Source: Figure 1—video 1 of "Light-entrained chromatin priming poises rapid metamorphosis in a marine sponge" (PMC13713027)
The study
The authors collect larvae of the sponge Amphimedon queenslandica, let them settle on a coralline alga, and measure gene expression and chromatin accessibility in swimming larvae and in postlarvae during the first hours after settlement. They also compare larvae kept in natural light with larvae kept in constant light past sunset.

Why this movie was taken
It is part of the basic description of early metamorphosis. One larva is filmed on a fragment of the alga Amphiroa fragilissima (the pink to orange branch); the pale body is the sponge, and the dark ring on it is the posterior pigment ring, marking the larval posterior end. No treatment or fluorescent marker is described; colours are those seen under a stereomicroscope. Single panel. Filming starts about 10 min after settlement began and runs to about 2 h, one image every 3 min, each a focus-stacked composite of 14 planes 25 µm apart. Playback is 180x. No clock or scale bar is visible in the frames supplied.

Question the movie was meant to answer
What changes, if any, occur in the shape, surface and pigment ring of the animal after it attaches to the alga, and when and where?

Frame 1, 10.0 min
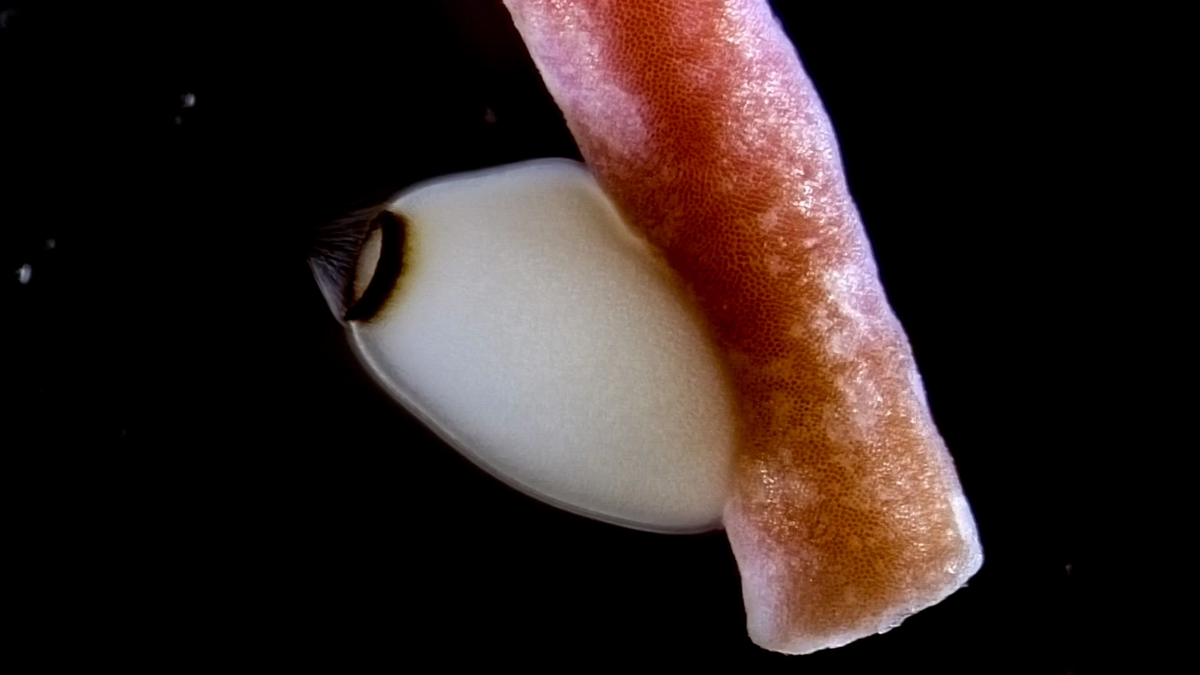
The animal is a parenchymella larva of *Amphimedon*, a ciliated outer epithelium around a subepithelial layer and a dense inner cell mass, with no nerves or muscles. From other work, the ring at its posterior pole combines pigment cells with long-ciliated cells that respond to light and steer swimming, probably through cryptochrome because sponges lack opsins. Secretory and sensory cells, including flask cells, are concentrated toward the anterior, and the larva normally settles on that end when it meets cues from coralline algae. Metamorphosis then dismantles the larval epithelium and reorganises its cells into a juvenile. The movie asks how quickly this larval architecture changes after attachment.

About 10 min into settlement, the sponge is already broadly applied to *Amphiroa*: its anterior side follows the curve of the branch, so it has probably flattened and adhered rather than merely touched down, although one frame cannot show how firmly. The rest is still larval. The body tapers to the posterior pole, the surface is smooth with a thin translucent rim that probably includes the ciliated epithelium, and the pigment ring is compact, encircling a pale pole. Long cilia still project from the ring as a tuft, so the steering organ is structurally intact, whether or not it is still working.

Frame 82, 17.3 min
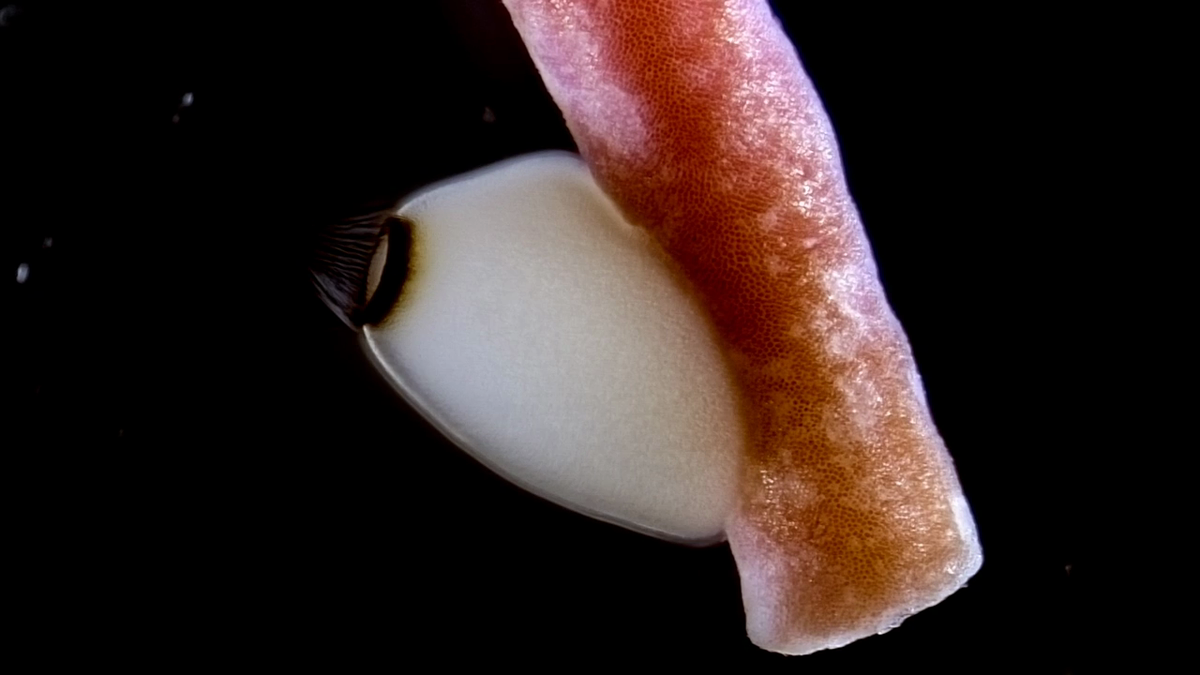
The postlarva is beginning to flatten onto the alga: it shortens slightly along its anterior-posterior axis and widens at its base. The pigment ring shifts a little toward the branch while both edges of the attached side creep outward along it, and the flanks straighten into a blunter, more conical outline. Movement in these opposing directions argues against simple drift and supports the earlier reading of real adhesion. With no muscle, the force probably comes from basal cells adhering and spreading, perhaps helped by actomyosin tension in the outer epithelium; the movie cannot separate these.

The posterior pole lags behind this change. The ring keeps its diameter and sharp border, and its narrower-looking opening is more likely a slight tilt than constriction. The long cilia still project, now as more separate strands, but images 3 min apart cannot show whether they beat. Body shape is therefore changing before the larval steering organ visibly breaks down.

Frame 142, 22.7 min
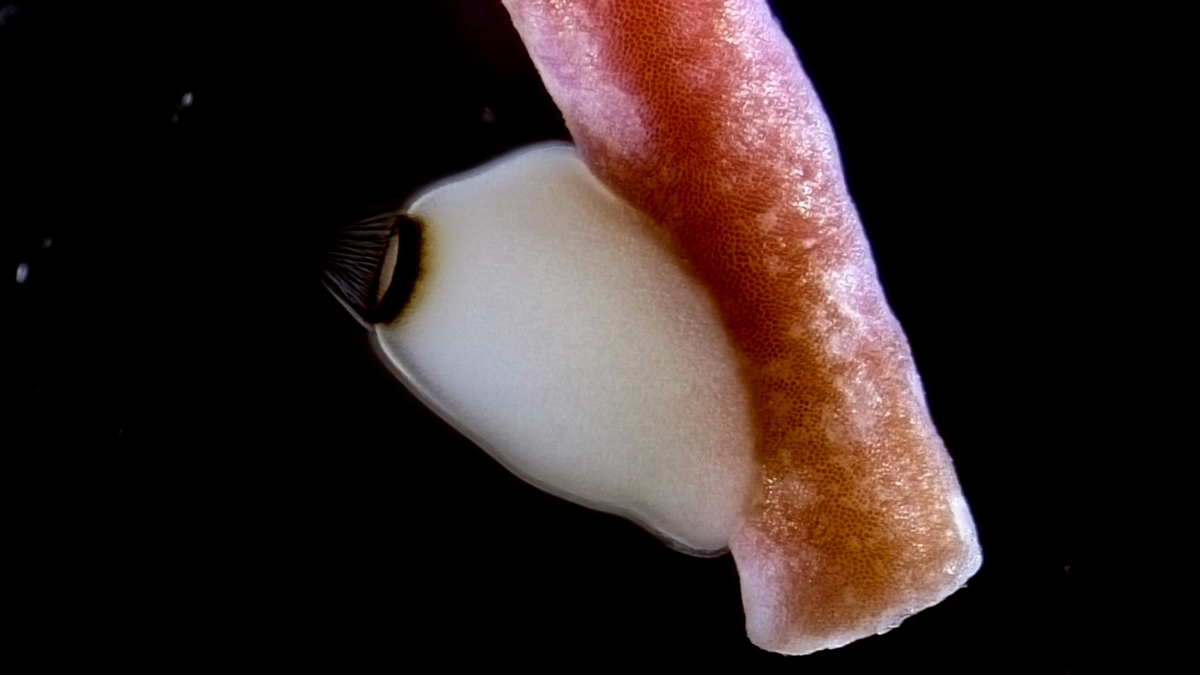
The postlarva's attached end is now spreading faster than the rest of the body can follow, so a distinct basal margin is forming. Both ends of the contact creep farther along the branch. The flank bends inward just behind the margin at the lower end, leaving a rounded, flared lip, and a shallower concavity appears between the ring and the opposite shoulder. A small gap at the upper contact also closes, suggesting that basal cells are extending adhesion into a fuller seal. Local spreading explains this better than uniform sagging, though tension in the outer epithelium may contribute.

The surface nearest the alga looks more granular and pinker. The grain may mean that epithelial cells there are rounding or loosening, starting from the anterior side; the tint may be only light from the alga or thinner tissue.

The posterior pole is carried a little closer to the branch, with the ring compact and its cilia still projecting, so remodelling remains concentrated at the base.

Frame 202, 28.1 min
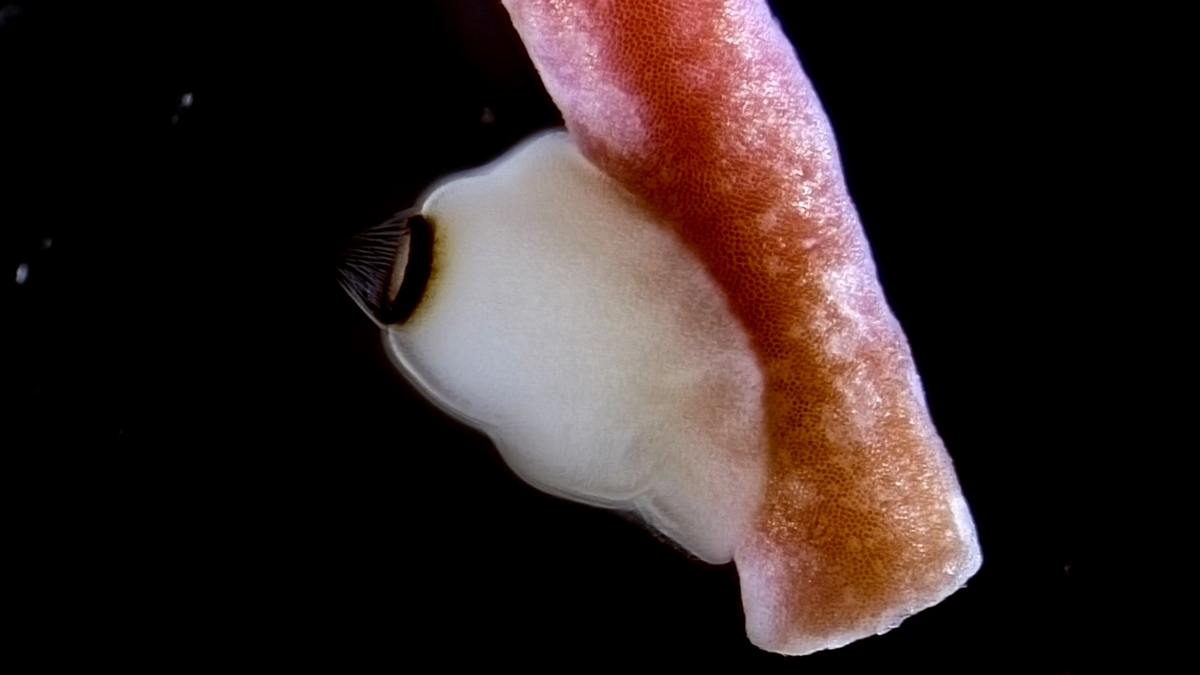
The postlarva is now shortening and spreading unevenly, so its smooth larval outline breaks into lobes and folds. A second furrow cuts into the lower flank midway to the ring, the basal furrow sharpens, and the concavity beside the upper shoulder deepens. Most of this creasing appears within about one 3-min imaging step. Uniform flattening would not give alternating bulges and furrows. The outer epithelium is probably buckling as the body shortens, or contracting in local bands through actomyosin; the frames cannot tell which.

The basal margin advances over the face of the branch, and pale creases run inward from it between darker pinkish patches. These sharp boundaries make reflected algal light a weaker explanation for the earlier tint; the margin is probably thinning as inner cells redistribute, though epithelial loosening remains possible.

The posterior pole moves farther toward the alga, while the ring keeps its diameter and projecting cilia. The flanks now bulge beside it, but the ring itself has not visibly broken down.

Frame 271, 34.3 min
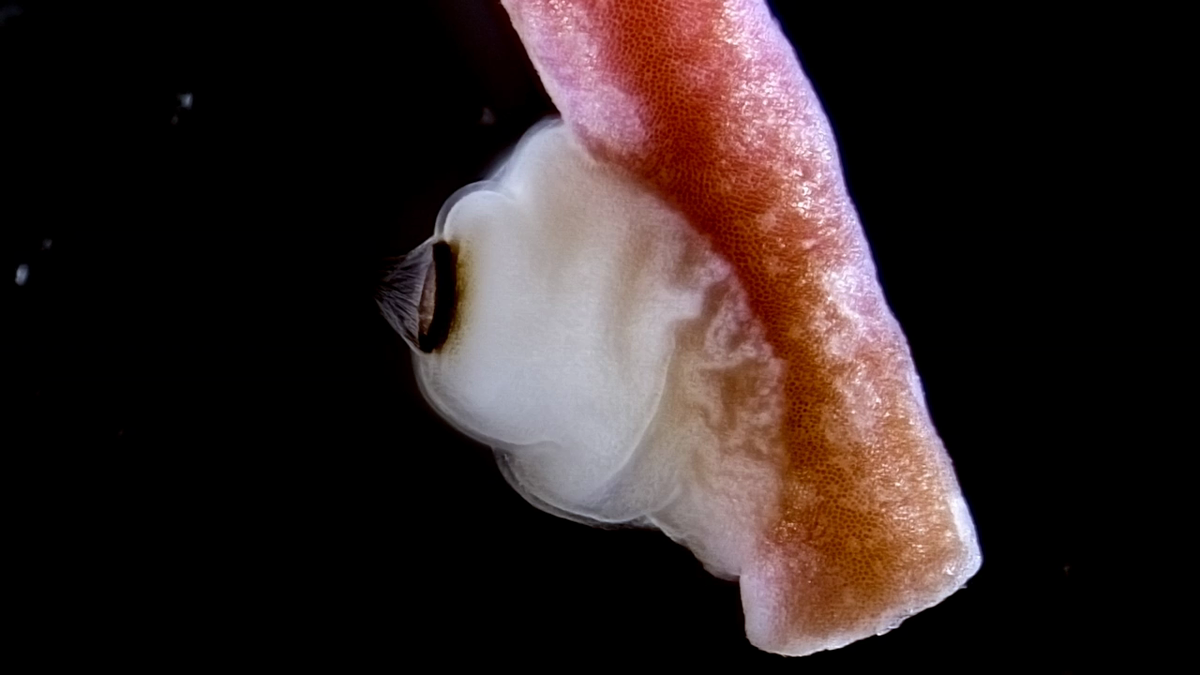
The postlarva is separating into two zones: a thick, opaque posterior mass and a thin basal skirt spread over the alga. Between them, the earlier basal furrow has become a sharp curved step, mostly within the first imaging step, and by 34 min the skirt's wrinkles extend farther toward the upper contact. Branch-coloured windows between pale ridges suggest that the alga shows through, which strengthens the earlier thinning explanation. The basal edge advances by only about a tenth of the ring's length at each end of the contact, while the front of the opaque tissue draws back three to four times as far. Much of this thinning therefore probably comes from inner cells withdrawing from the skirt or being redistributed into its ridges, rather than from spreading alone.

A clear layer also widens over the bulges beside the ring and on the lower flank. The inner mass is probably pulling away from the outer epithelium, or the epithelium is lifting off it; both surfaces still look continuous.

The posterior pole is carried closer to the branch with its ring tilted more edge-on. The ring's long diameter is nearly unchanged and its cilia still project, but they now draw together into a narrower, pointed cone. The ring is being moved without visible dismantling.

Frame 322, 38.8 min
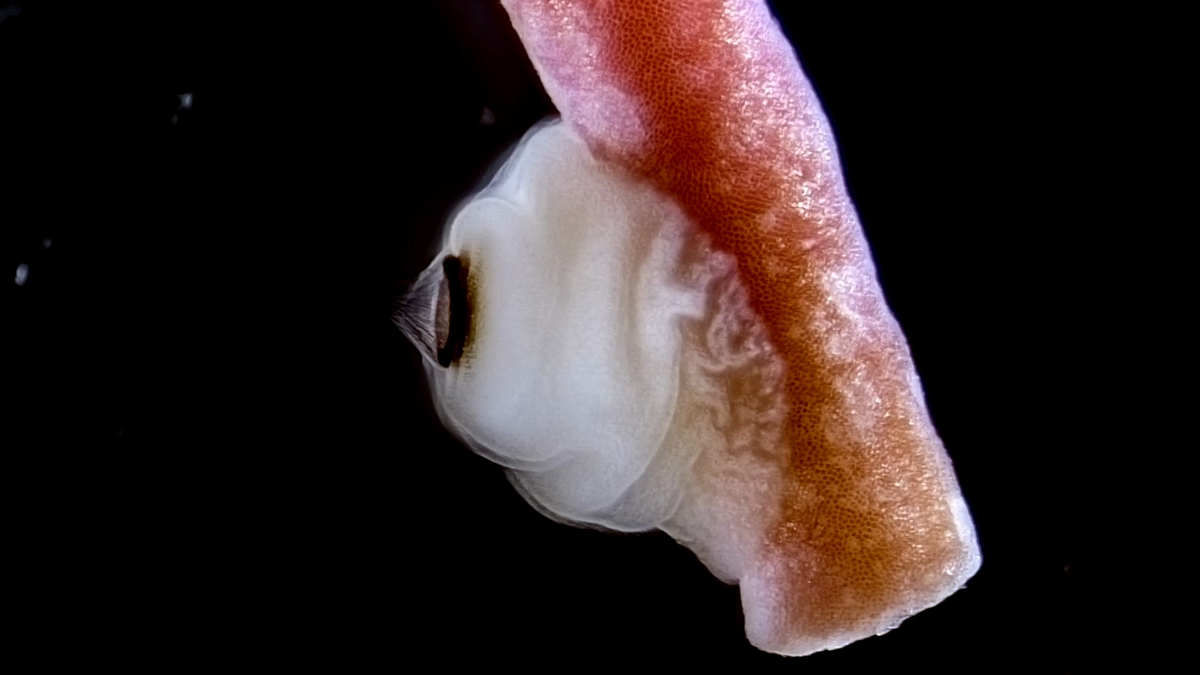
The postlarva keeps compacting toward the alga, and its inner mass is now folding in bands that run roughly parallel to the pigment ring. New shallow ridges and grooves cross the opaque posterior mass from flank to flank, all appearing within a single 3-min imaging step. Creases at right angles to the shortening axis fit axial compression, whether from basal spreading pulling the body down or from circumferential actomyosin contraction.

Beside the ring, the translucent outer layer now runs more directly across the notch between the ring-side bulge and the upper shoulder, while the dense inner tissue beneath stays indented. This supports the epithelium and inner mass separating, rather than creasing together as one sheet. The skirt's wrinkles become finer and more numerous, though its edge barely advances, so local reorganisation there outpaces spreading.

The posterior pole moves about a sixth of a ring diameter toward the branch. The ring keeps its length and its cilia. The brown, streaky halo on its body side looks broader, which could be tilt or early loosening of pigment cells.

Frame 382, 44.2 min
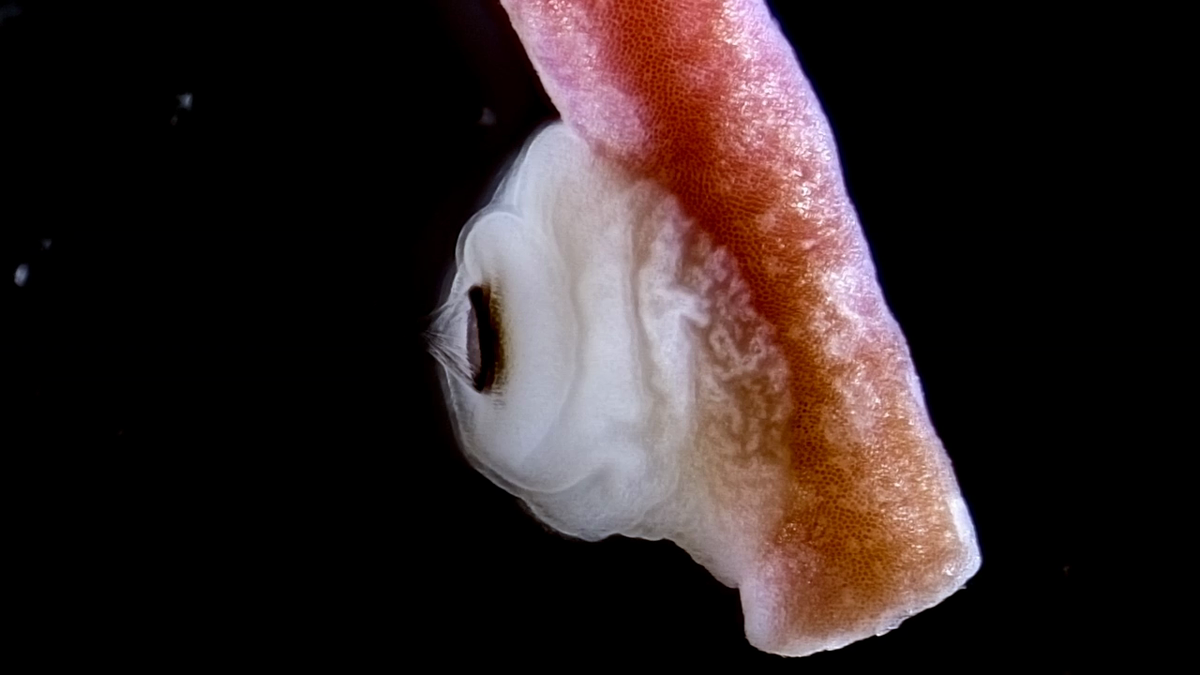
The postlarva is telescoping toward the alga as its thick body folds into tiers and its basal boundary breaks down. A groove sharpens behind the pigment ring, leaving a posterior cap stacked over the next band. This supports axial compression, although contraction in local bands could also contribute.

On the lower flank, the step between body and skirt fades, mostly in the later imaging step. The tissue there turns grainier, and the wrinkled zone extends toward the ring while the outer edge barely moves. The earlier two-zone split was therefore transient: the skirt's reorganisation is probably recruiting cells from the thick mass, though thinning cannot be distinguished from epithelial loosening.

The ring is carried about a third of its diameter, partly sideways, and its axis tips, suggesting uneven shortening. Its length and cilia persist. The translucent layer stands farther off beside its lower end, consistent with continued separation or tilt. The brown halo does not clearly broaden again, so pigment-cell loosening gains no support.

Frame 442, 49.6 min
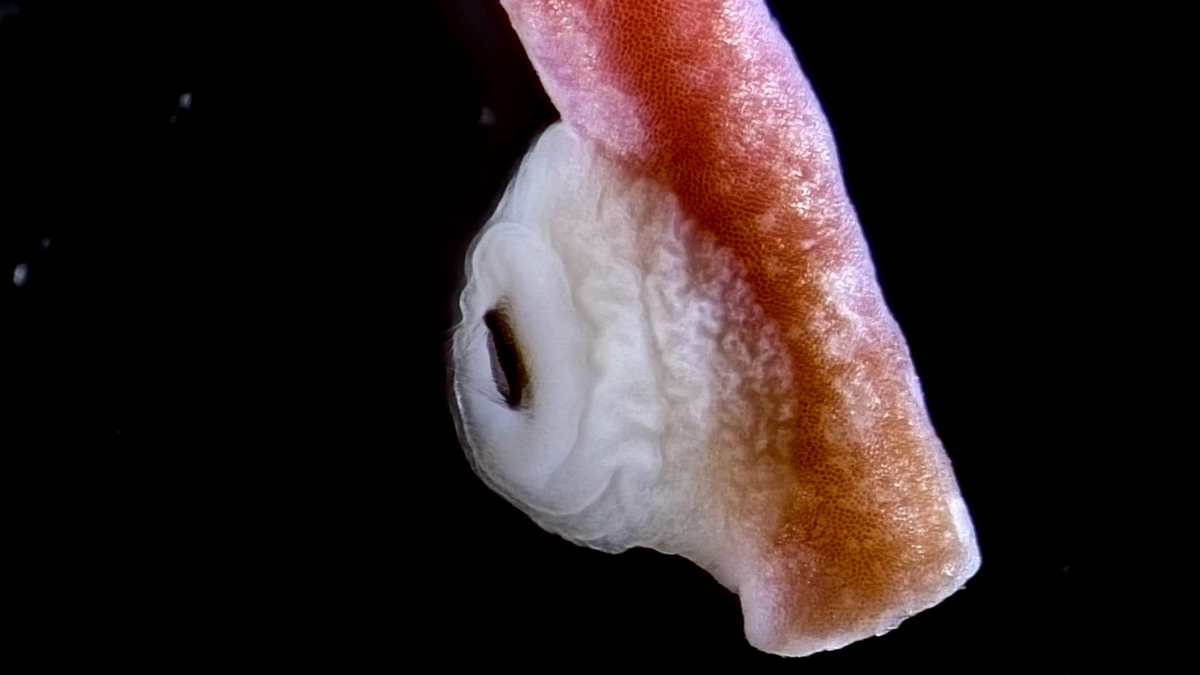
The postlarva's posterior pole is now sinking beneath a translucent outer layer, and its ciliary tuft loses most of its outward reach. The ring moves about a quarter of its length toward the alga and lower flank and tips further, in two imaging steps, while the outer contour in front of it retreats less. Fine strands still cross the widened gap, but few pass the contour, so the cilia are being enclosed, folded or shortened rather than clearly lost. The ring stays compact.

A layer lying outside the ring complicates my earlier reading of lifted epithelium, since ring cells belong to the surface. It could instead be a secreted coat, a ciliary fringe or a raised epithelial lip around an inward-dimpling pole.

Wrinkling now reaches the formerly smooth middle band, and the edge of the posterior cap becomes scalloped. The skirt's coarse ridges give way to finer ones while its margin barely moves. Surface remodelling is therefore spreading posteriorly, probably through continued buckling and cell rearrangement, with the cap still smoothest.

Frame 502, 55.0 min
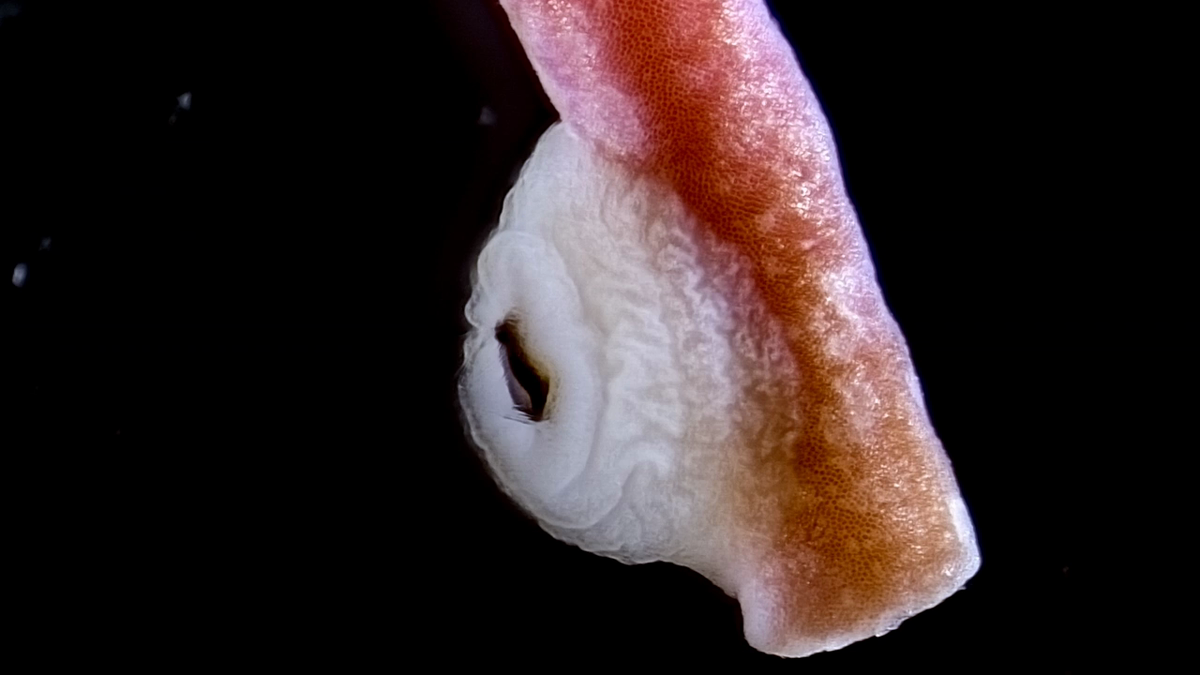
The postlarva is drawing its posterior pole inward, and the pigment ring now sits in a recess behind a pale, opaque lip. The ring moves roughly a fifth of its length toward the alga, and tissue on its free side looks thicker and whiter while the smooth clear gap there shrinks. This favours last note's raised lip around a dimpling pole over a secreted coat. Most strands no longer pass the contour, but a small wisp still emerges at the notch opposite the ring's upper end, and a few short ones lie across its lower end. The cilia are therefore probably being folded in or shortened, and not all are gone. The ring keeps its length, but its body-side wall becomes angular and brown-edged, either from tilt or from its first real deformation.

In the middle band, the long groove parallel to the ring breaks into short, sinuous folds, many crossing the earlier direction, and the lip's contour crinkles. Such a labyrinth suggests compression along more than one axis, probably as the surface area shrinks, rather than axial shortening alone. The basal margin barely advances.

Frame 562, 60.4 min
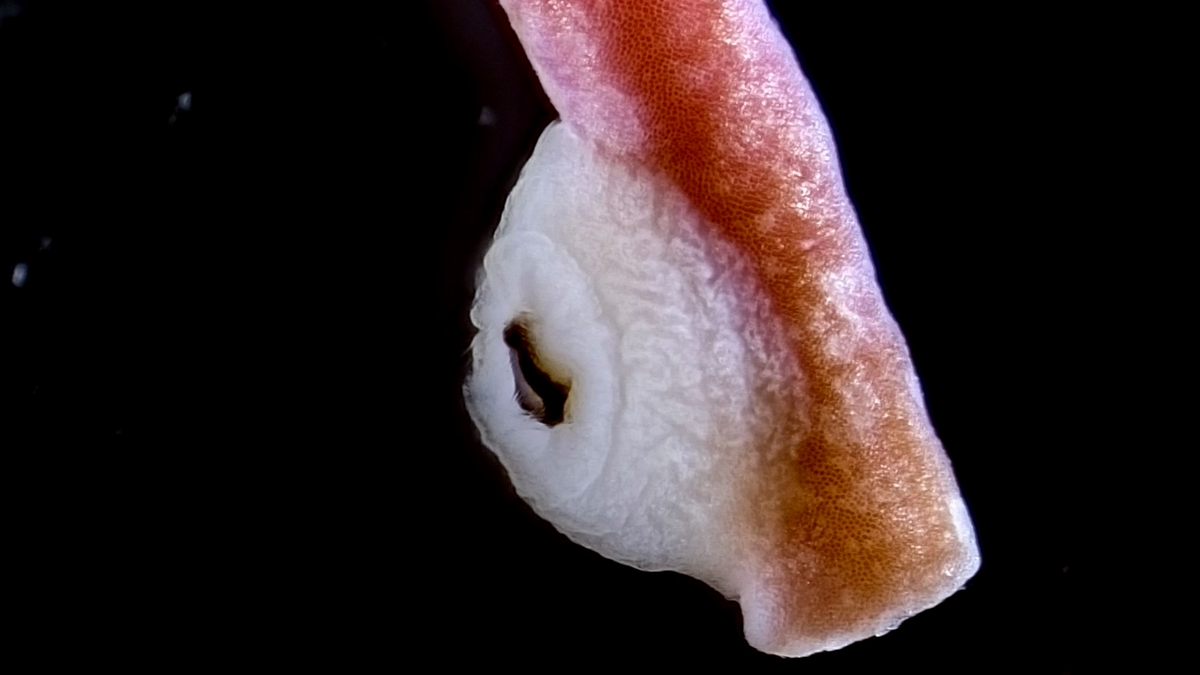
The postlarva is smoothing its flanks into a fuller dome while its pigment ring begins to lose its larval shape. The ring moves about an eighth of its length farther inward. Its body-side wall, stepped and brown-edged, bulges toward the alga near the lower end, while the upper end becomes a narrower knob. The ring's outline widens and more of the pale interior shows, so tilt contributes, but tilt alone would not make one wall irregular. This favours last note's real deformation, probably uneven pull from the infolding pole or loosening contacts between ring cells. Pigment does not visibly disperse.

Short strands line the free side of the recess and a few still reach past the lip, so some ring cilia persist.

On the lower flank, the large fold survives the first imaging step, then gives way to fine grain in the second; the cap's lower edge blends into the band below and the contour fills outward. Opaque tissue moves back over the translucent skirt by roughly a fifth of the ring's length, while the basal margin itself advances by no more than about a twentieth. Inner cells are therefore probably being redistributed into the thin base and flank, although the epithelium may also be loosening and relaxing its buckles.

